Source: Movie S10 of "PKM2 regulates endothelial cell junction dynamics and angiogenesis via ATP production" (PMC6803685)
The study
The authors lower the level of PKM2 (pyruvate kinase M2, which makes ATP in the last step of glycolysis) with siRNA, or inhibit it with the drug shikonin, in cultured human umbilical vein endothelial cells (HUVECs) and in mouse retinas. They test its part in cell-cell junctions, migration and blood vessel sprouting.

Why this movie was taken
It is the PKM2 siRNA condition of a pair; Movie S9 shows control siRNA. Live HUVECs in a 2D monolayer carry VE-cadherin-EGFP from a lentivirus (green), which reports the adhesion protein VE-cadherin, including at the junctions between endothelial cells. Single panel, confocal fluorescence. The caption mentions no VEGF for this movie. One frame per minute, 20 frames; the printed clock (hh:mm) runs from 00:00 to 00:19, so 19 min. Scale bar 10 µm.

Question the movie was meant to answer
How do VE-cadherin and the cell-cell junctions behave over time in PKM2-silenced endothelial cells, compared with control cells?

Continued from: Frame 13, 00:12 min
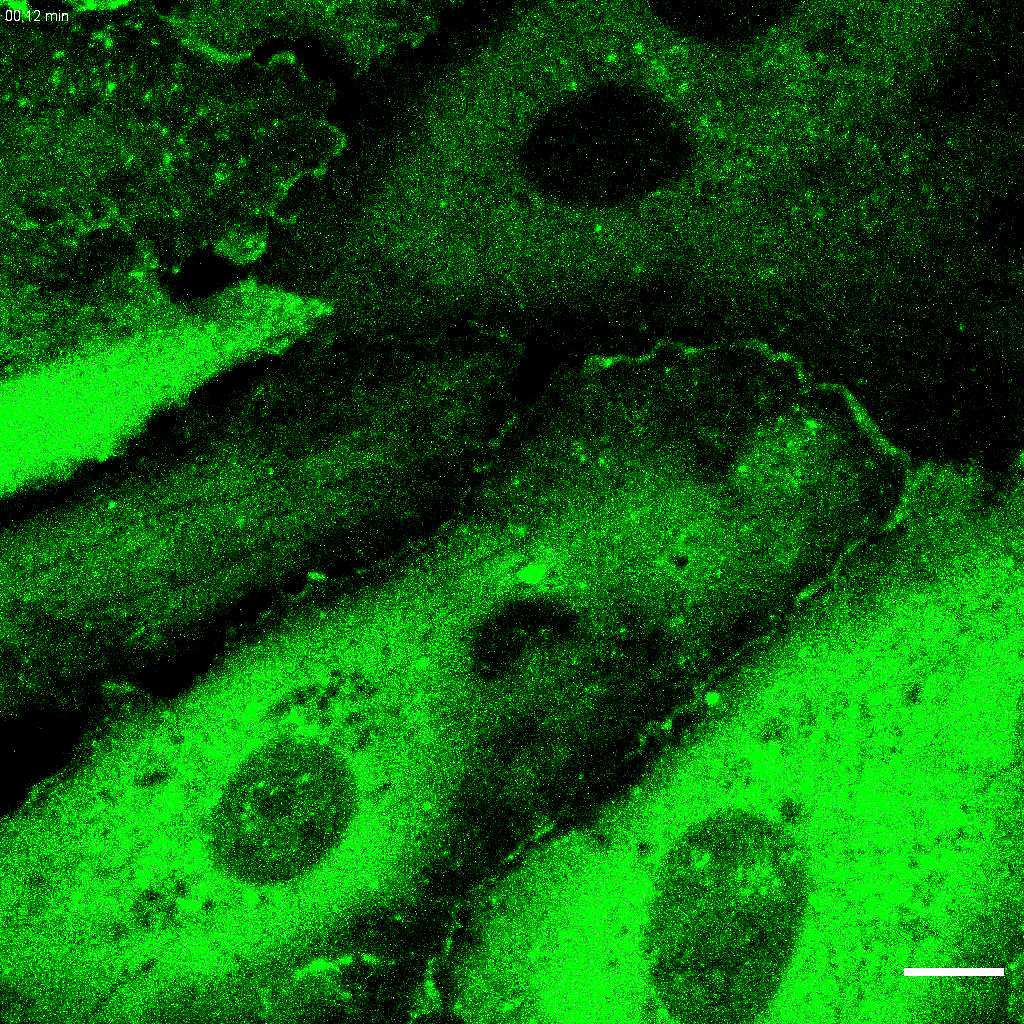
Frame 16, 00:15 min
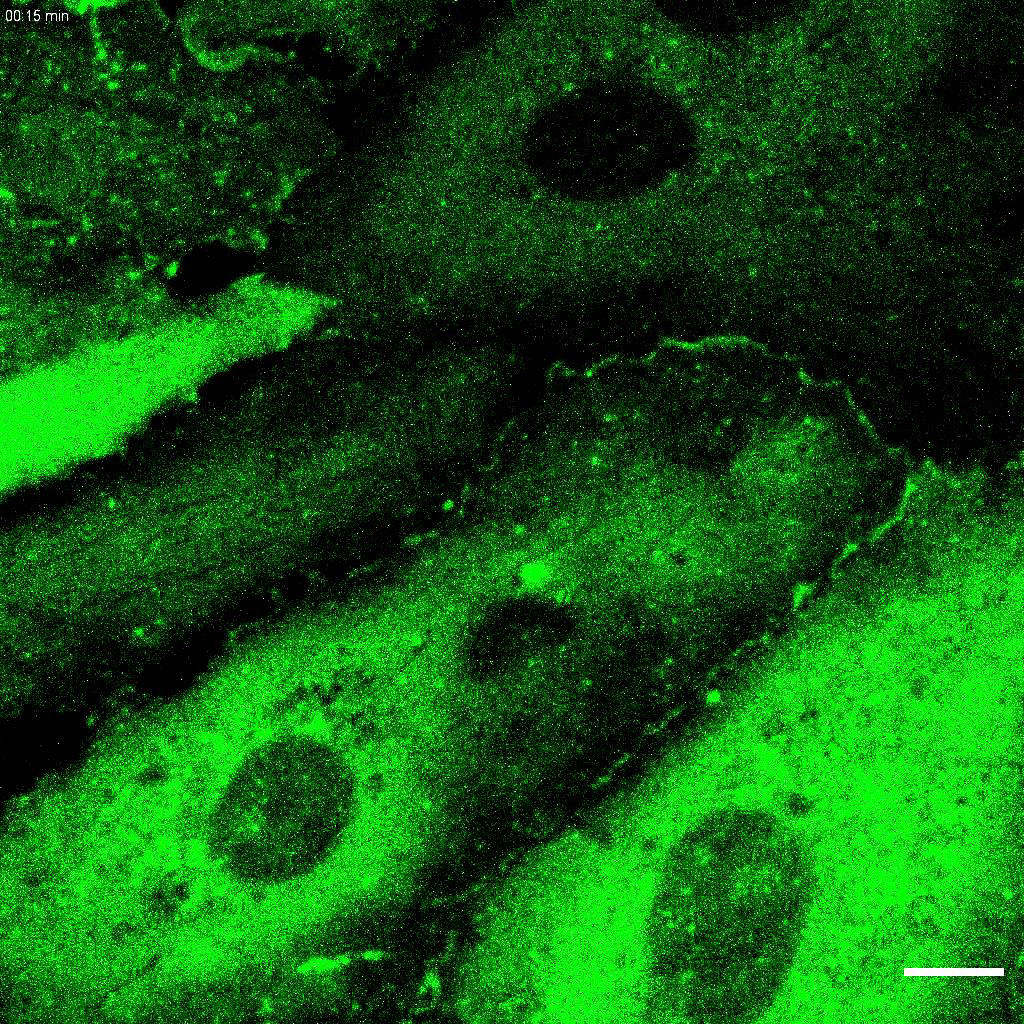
The silenced upper-left cell pulls in its protrusion and the openings around it grow, while the central cell moves VE-cadherin from one side of its tip to the other. Beside the lower opening, the rounded lobe shrinks within a minute to a small knot, and the scalloped border above gathers into thick VE-cadherin patches that mostly fade by 14 minutes. As the lobe withdraws, that opening nearly doubles, from about 12 to 22 µm² between 12 and 14 minutes, and the dark space beyond the outer border also widens. Organelles in the central cell stay visible throughout, so this was probably actomyosin-driven retraction, bunching VE-cadherin before it dispersed or was internalised. The protrusion did not establish lasting contact.

Around the tip itself, the thick strand thins progressively to 15 minutes. On the shoulder just below, the opposite happens: VE-cadherin brightens each minute into a line that runs onto the lower flank, where a small tuft forms. Because these adjoining stretches change in opposite directions, local rebuilding or redistribution explains them better than focus.

VE-cadherin also extends toward the corner slit, which stays wide. Fine line segments return along parts of the upper flank between persistent dark gaps, so its loss was not complete everywhere.

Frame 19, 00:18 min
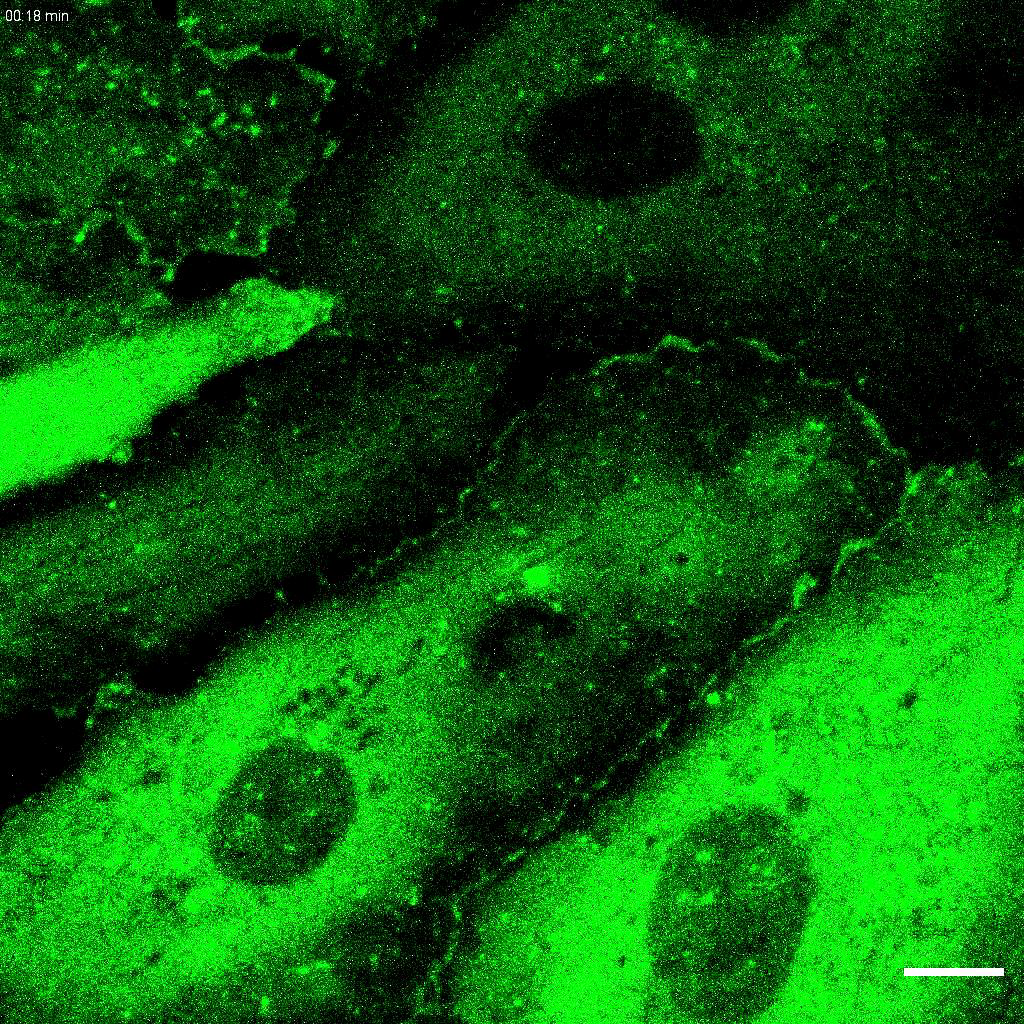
The silenced cells line more of their border with VE-cadherin again, while the gaps between attachments stay open. On the central cell's upper flank, a short segment brightens at 16 minutes and a thin line links it toward the corner slit by 17. Farther back, a strand between two dark openings widens into a looped tuft by 18 minutes, probably a folded membrane bridge, while the dark spaces along this flank have grown to their largest area so far.

The field brightens at 18 minutes, so some continuity, including that along the lower flank, is probably recovered view. Local turnover continues too: VE-cadherin thickens along the tip at 16 minutes and then thins, while the shoulder line below it fades by 17 and is rebuilt by 18. The lining nearest the corner slit disappears by 18 and the slit widens.

The upper-left cell, whose outer border carried little VE-cadherin at 15 to 17 minutes, shows an angular, segmented border at 18, although its puncta and cytoplasm had stayed bright throughout. That favours VE-cadherin returning to the margin over a simple focus change. The margin still faces a dark space, and VE-cadherin edges the lower opening without closing it, so the cell lines its free edge more than it seals it. PKM2 loss has not stopped junction remodelling.

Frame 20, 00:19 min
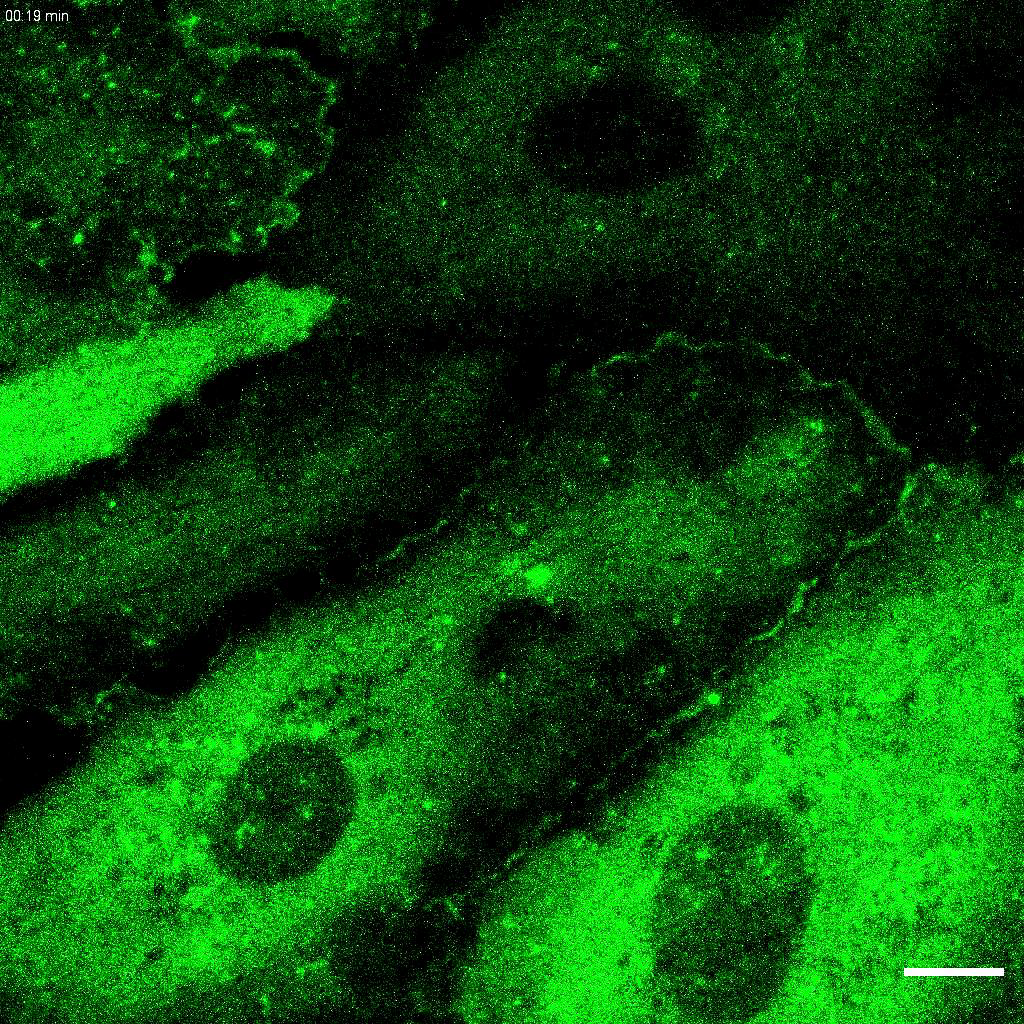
The silenced cells end the movie still rearranging VE-cadherin, joining it in some stretches while others fade. Around the central cell's tip, separate segments link into a thin, nearly continuous line, probably as clusters merge or membranes regain contact. Lower-flank beads give way to two smoother strands with a break between them, and the upper flank gains a short line as the stretch toward the corner slit fades.

Farther back, the looped tuft shrinks to a small hook, perhaps as the membrane fold retracts, and the fine strands between the openings dim. The whole field is about a fifth dimmer in this frame, so much of this fading may be focus or excitation, but not the newly joined segments.

The upper-left cell's outer border becomes more continuous and curls into small lobes, suggesting renewed protrusion, while its lower-left strand breaks into knots. Over 19 minutes, PKM2-silenced junctions stayed mobile, but the corner slit, the dark spaces along the upper flank and the lower upper-left opening all ended larger than they began, so remodelling here did not restore contact. Such opening would fit contraction outpacing the building of new adhesion, though this movie reports neither force nor ATP, and attributing it to PKM2 loss depends on the control.

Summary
These PKM2-silenced HUVECs adhere through VE-cadherin, which binds its counterpart on neighbouring cells and links through catenins to actin. Contacts depend on actin force and vesicle traffic, both of which use ATP.

At 00:00 the central cell had wavy junctions and a broad VE-cadherin patch at its rounded end, probably a membrane overlap. The patch narrowed by 2 min, and the upper flank thinned and broke at 4–5 min. Focus exaggerated that loss, but at 6 min, in clear view, its brightest stretch held only about half its starting signal.

From 7 to 9 min contacts began to part: a dark space spread along the upper-left cell's outer border, and the corner slit widened as the strand below it was lost. At 12–15 min the upper-left cell withdrew a lobe while the opening beside it nearly doubled, and the central cell's tip line thinned as its shoulder line strengthened. By 19 min the tip and lower flank held thin lines, while the upper flank kept only fragments beside dark spaces. Junctions were remodelled locally throughout, but gaps grew overall.

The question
The movie answers this partly. PKM2-silenced junctions remain mobile: VE-cadherin segments join, thicken, break and fade within minutes. But lining is lost on balance. Detectable line-like VE-cadherin falls by about 30–55% depending on the cut-off, mostly in the first 6 min, and dark spaces along the upper flank grow from about 9 to over 35 µm². At 13–15 min VE-cadherin builds on the shoulder as it thins at the tip, so uniform bleaching or defocus cannot explain both.

In the control-siRNA movie (S9), junctions are also patchy and rearrange, and the amount of line-like VE-cadherin ends about where it began. That fits less stable junctions after silencing. Three limits matter. The minute-to-minute overlap of junction lines is about equal in both fields, so slower movement is not shown. Dark areas exist and grow modestly in the control too. And a vehicle-treated field (S5) lost a similar share of its lines over 14 min, though without opening gaps. With one field per condition, the widening gaps are suggestive, not proof of a PKM2 effect.

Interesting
1. One bright VE-cadherin spot on the lower flank persists from 00:00 to 00:19, shifting only about 1 µm while the strands beside it change. It may be a stable adhesion anchor, or a stalled vesicle or aggregate. I am confident it persists, less so of its identity. FRAP and labelling of surface VE-cadherin, vinculin and endosomes would distinguish these.

2. The brightly expressing cell beside the upper-left opening extends its pointed end steadily by about 3.5 µm, while that opening ends larger, at about 18 µm² against 11 at the start. This suggests protrusion with little new adhesion. The advance is clear; the missing adhesion is less certain. A membrane dye, LifeAct and z-stacks would test it.

3. The upper flank develops a row of scalloped dark spaces, first seen at 4–6 min and largest at 18–19 min, and the corner slit above them opens over the same period. Tension may pull membrane away between remaining tethers, though a dim, thin neighbour could look similar. I am moderately sure they are gaps. Extracellular dextran, a membrane dye and myosin inhibition would test both ideas.

